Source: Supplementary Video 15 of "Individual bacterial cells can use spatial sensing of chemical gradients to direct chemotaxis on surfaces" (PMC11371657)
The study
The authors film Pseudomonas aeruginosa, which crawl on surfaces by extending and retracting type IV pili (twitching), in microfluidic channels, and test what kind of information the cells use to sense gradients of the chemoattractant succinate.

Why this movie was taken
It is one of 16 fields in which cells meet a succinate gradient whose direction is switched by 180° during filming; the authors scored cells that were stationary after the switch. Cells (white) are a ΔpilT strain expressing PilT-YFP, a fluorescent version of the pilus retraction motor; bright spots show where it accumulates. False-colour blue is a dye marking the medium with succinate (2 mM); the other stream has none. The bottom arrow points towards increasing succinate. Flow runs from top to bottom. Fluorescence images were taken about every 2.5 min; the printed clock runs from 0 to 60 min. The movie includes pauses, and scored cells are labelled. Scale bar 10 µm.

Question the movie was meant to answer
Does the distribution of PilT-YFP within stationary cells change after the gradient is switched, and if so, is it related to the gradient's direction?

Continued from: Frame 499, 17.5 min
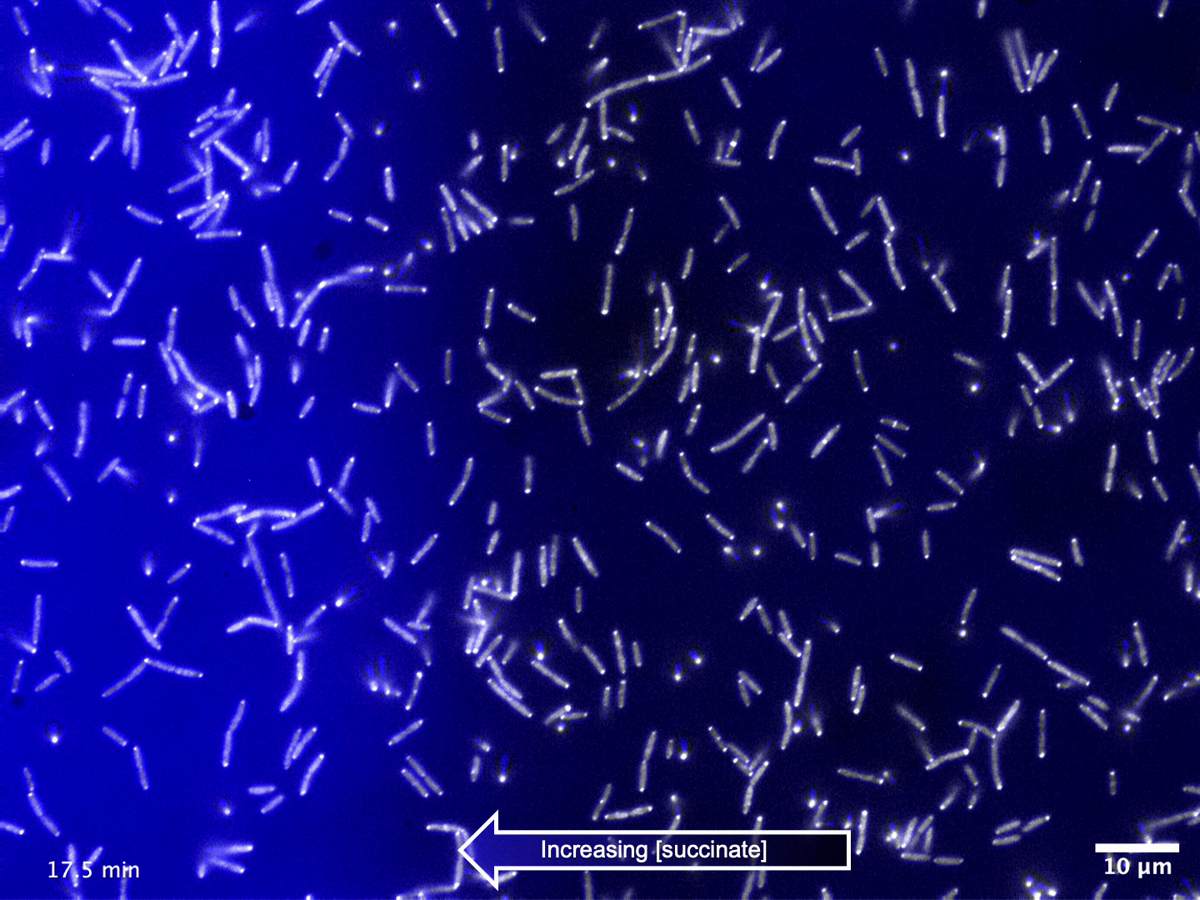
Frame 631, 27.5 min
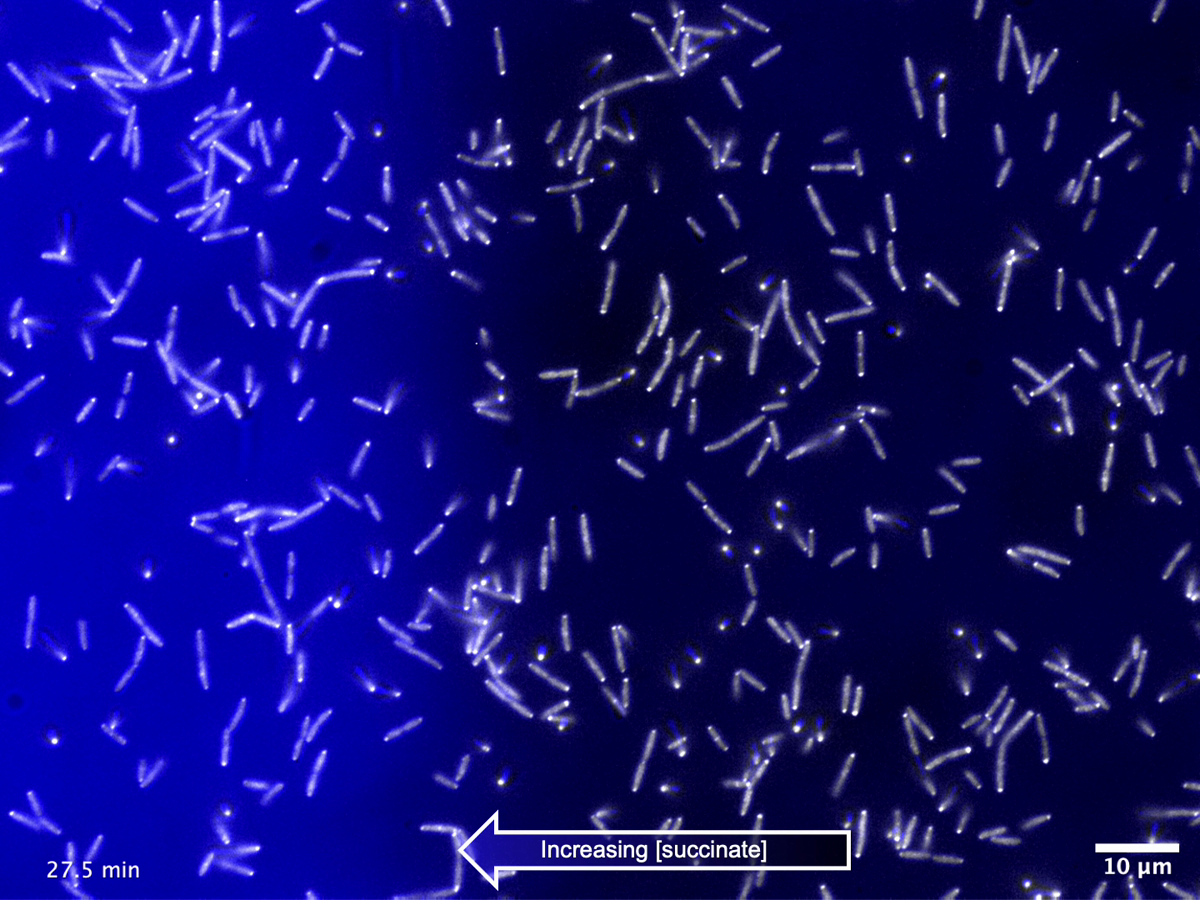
The reversed gradient is now established, with its profile almost unchanged across these 10 minutes and a clear slope only in a band roughly 30 µm wide. A resting cell therefore senses little change over time, while its poles differ most inside that band.

Individual scored cells now redistribute motors, in both directions. Cell 4 starts with equal poles; crawling about 4 µm toward succinate, past a rod with which it briefly forms an inverted L, it keeps its leading pole bright while the trailing pole falls to about half. Cell 6 brightens its succinate-facing pole by 25 min as it moves that way. Cell 7 does the opposite: its succinate-facing pole fades, leaving the far pole bright. Cells 1 and 5 hold PilT-YFP at the succinate-facing pole to 22.5 min, then lose much of it by 27.5.

Cell 8 divides at its mid-body spot between 22.5 and 25 min, and the daughter that stays has a bright new pole there. That spot marked a future pole, not a gradient response.

The T-shaped group and bent chain held position throughout.

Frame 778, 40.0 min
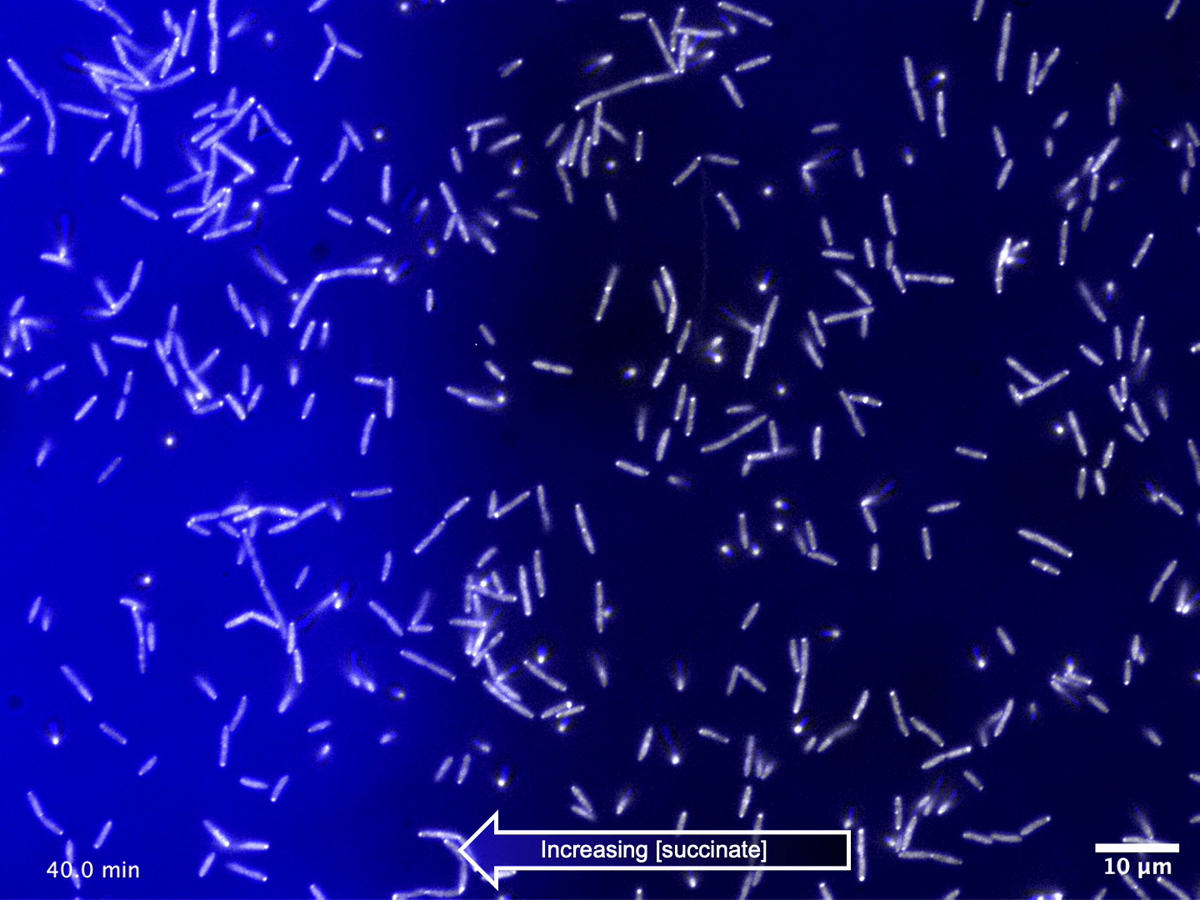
Under the steady reversed profile, some cells complete a switch of poles. Cell 5's far pole more than doubles between 27.5 and 30 min while its succinate-facing pole dims; the cell then crawls a micron or more down the gradient. Cell 1 also becomes brighter at its far pole by 35 min. Both fit their incorrect marks, and cell 5's motion suggests that the motors had moved to its new leading pole. Cell 7 also keeps its brighter pole away from succinate. Cell 14, nonpolar at first, gathers modestly more PilT-YFP at the succinate-facing pole. So PilT does relocate in stationary cells, but isolated resting rods compared before and after show no shared shift.

Rods on the depleted side are settling. About 66% stay within 0.6 µm per step here, against 49% over the previous 10 min and before the switch. The delay argues against an immediate effect of losing succinate.

Some cells still leave: beside cell 13 a curved rod blurs between 30 and 32.5 min and is gone by 35. A faint wavy line along the flow at 40 min could be an extracellular strand or a cell swept away during exposure.

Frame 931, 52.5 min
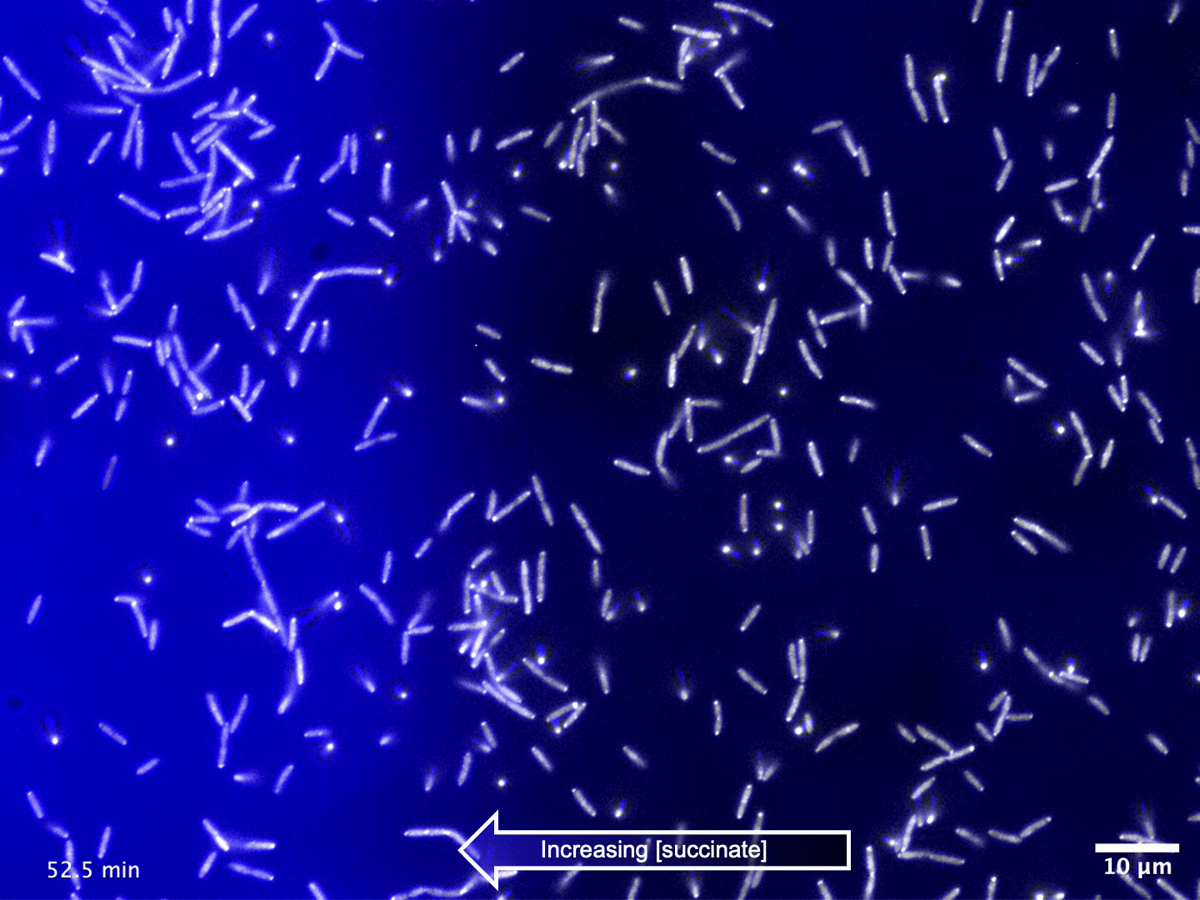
The reversed profile still holds, so cells here have about 35 min of steady spatial signal behind them. The bent chain keeps polar PilT-YFP, while the T-shaped group's stem stays mostly diffuse, so even long-resting cells need not gather motors at their poles. The T's crossbar gives way between 50 and 52.5 min, when one rod swings aside.

Tilt now mimics a pole switch. Cell 7's bright far pole drops to less than half between 42.5 and 45 min, but that end has blurred away from the surface. Cell 14's stronger succinate-facing spot at 50–52.5 min likewise coincides with its other end lifting, though by then it has crept about 2 µm toward succinate.

In the succinate-poor region, a brilliant cluster stays compact until 47.5 min, then opens into separate rods by 50 min. Its brightness probably came partly from overlapping or tilted bodies. Nearby, a rod lying flat at 42.5 min is blurred by 45 and apparently on end by 47.5. A rod leaving a V keeps its mid-body spot without visibly splitting, so if that marks division, separation is slow.

The wavy line was gone by 42.5 min, arguing against a lasting strand.

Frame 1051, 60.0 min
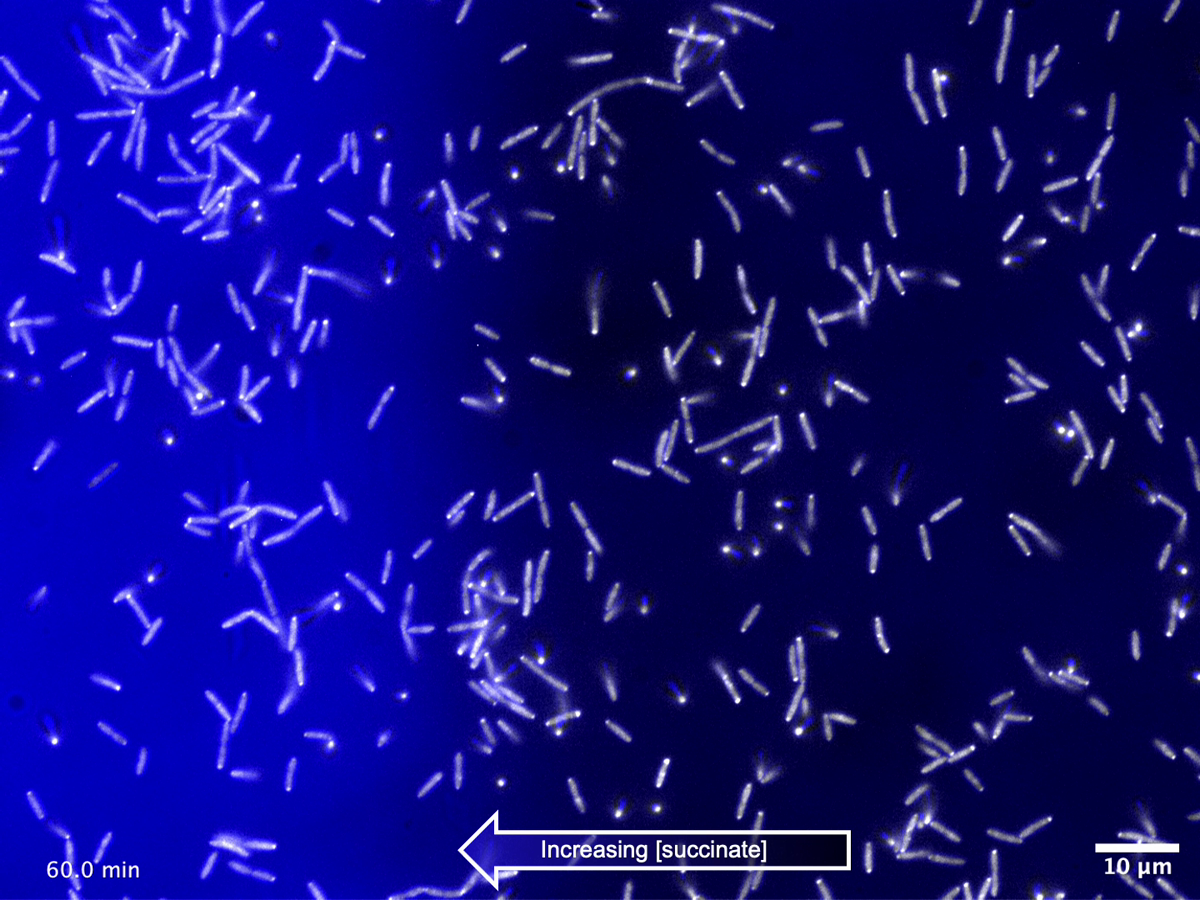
The reversed gradient persists to the end, giving cells more than 40 min to compare their poles under a nearly steady profile. I still see no shift of PilT-YFP shared by the population. Cell 14 keeps its stronger succinate-facing pole, although its other end remains partly lifted. The spatial response therefore lies in individual cells. The authors' 11 correct and 3 incorrect labels fit a bias toward the new gradient rather than a rule, though one field is suggestive, not conclusive.

In the succinate-poor region, a long rod pinched at its middle separates into two rods of about equal length between 55 and 57.5 min, probably a division, and one that showed no strong mid-body spot beforehand. Cells therefore keep growing and making new poles after succinate has gone.

Even the bent chain finally yields: its joint has slipped by 57.5 min, and its cross-flow arm swings and blurs by 60, probably after losing grip. A rod with strong spots near both ends appears between 57.5 and 60 min where none lay before; that is an arriving cell, not motor redistribution in a stationary one.

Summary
Pseudomonas aeruginosa cells twitch by extending type IV pili from a pole and retracting them, with PilT powering retraction. PilT-YFP shows where these motors gather, not whether they are pulling. From 0 to 15 min, under the original gradient, many rods rested with PilT mainly at one or both poles, while others swung, tilted, detached or appeared on bare surface, probably through pilus retraction, flow and new attachment. By 17.5 min the gradient had reversed: cells on the formerly poor side gained succinate, most of the field lost it, and a few near the crossover saw mainly a change of slope. The profile then stayed nearly steady to 60 min. PilT showed no shift shared by the population, but single cells switched or lost a bright pole between about 20 and 35 min, and several then crawled toward the brighter pole. Cell 8 divided at 22.5–25 min. Rods gradually settled, although even long-standing groups eventually loosened.

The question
Yes for individual cells; the link to direction is a bias, not a rule. Isolated resting rods compared before and after the switch show no mean change in pole balance. Among scored cells, cell 4 dims its trailing pole as it crawls toward succinate, cell 6 brightens its succinate-facing pole, and cell 14 does so modestly. Cells 1 and 5 instead shift PilT to the far pole by 30–35 min, after which cell 5 crawls down the gradient; cell 7 loses its succinate-facing spot. These three are the ones marked incorrect, so "correct" evidently means polarising toward succinate: 11 of 14 by the authors' scoring. I could not resolve every correct cell. Cell 10's pole brightened before the switch, tilt can mimic redistribution, and there is no unswitched control. Cell 14 gained succinate and cells 4 and 6 lost it, yet all favoured the new direction, which fits comparison between poles better than sensing over time, but weakly: the scored cells were chosen because they repolarised, and cells 4 and 6 lay where the gradient was shallow.

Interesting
First, mid-body PilT can mark a future pole. Cell 8 split at its spot and the remaining daughter kept a bright new pole, yet cell 6 kept a spot to 35 min without visibly splitting, and a pinched rod separated at 55–57.5 min without a strong one. Motors may be recruited before division in some cells. Fairly confident for cell 8 only; co-image FtsZ and a membrane dye.

Second, cells 7 and 8 lay side by side and started bipolar, yet are scored differently. Cell 8 was about to divide, so division stage or pole age may affect how a stimulus is read. Low confidence from one pair; compare sister cells of known pole age, with a Pil-Chp reporter.

Third, rods settle. On the side that lost succinate, the fraction staying within 0.6 µm per step rose from 49% to about 70%, but only more than 10 min after the switch, and the other side settled too, from 58% to 77%. Stronger adhesion, c-di-GMP or slow starvation could each contribute. The trend is clear, the cause uncertain; run an unswitched control with a c-di-GMP reporter and labelled pili.

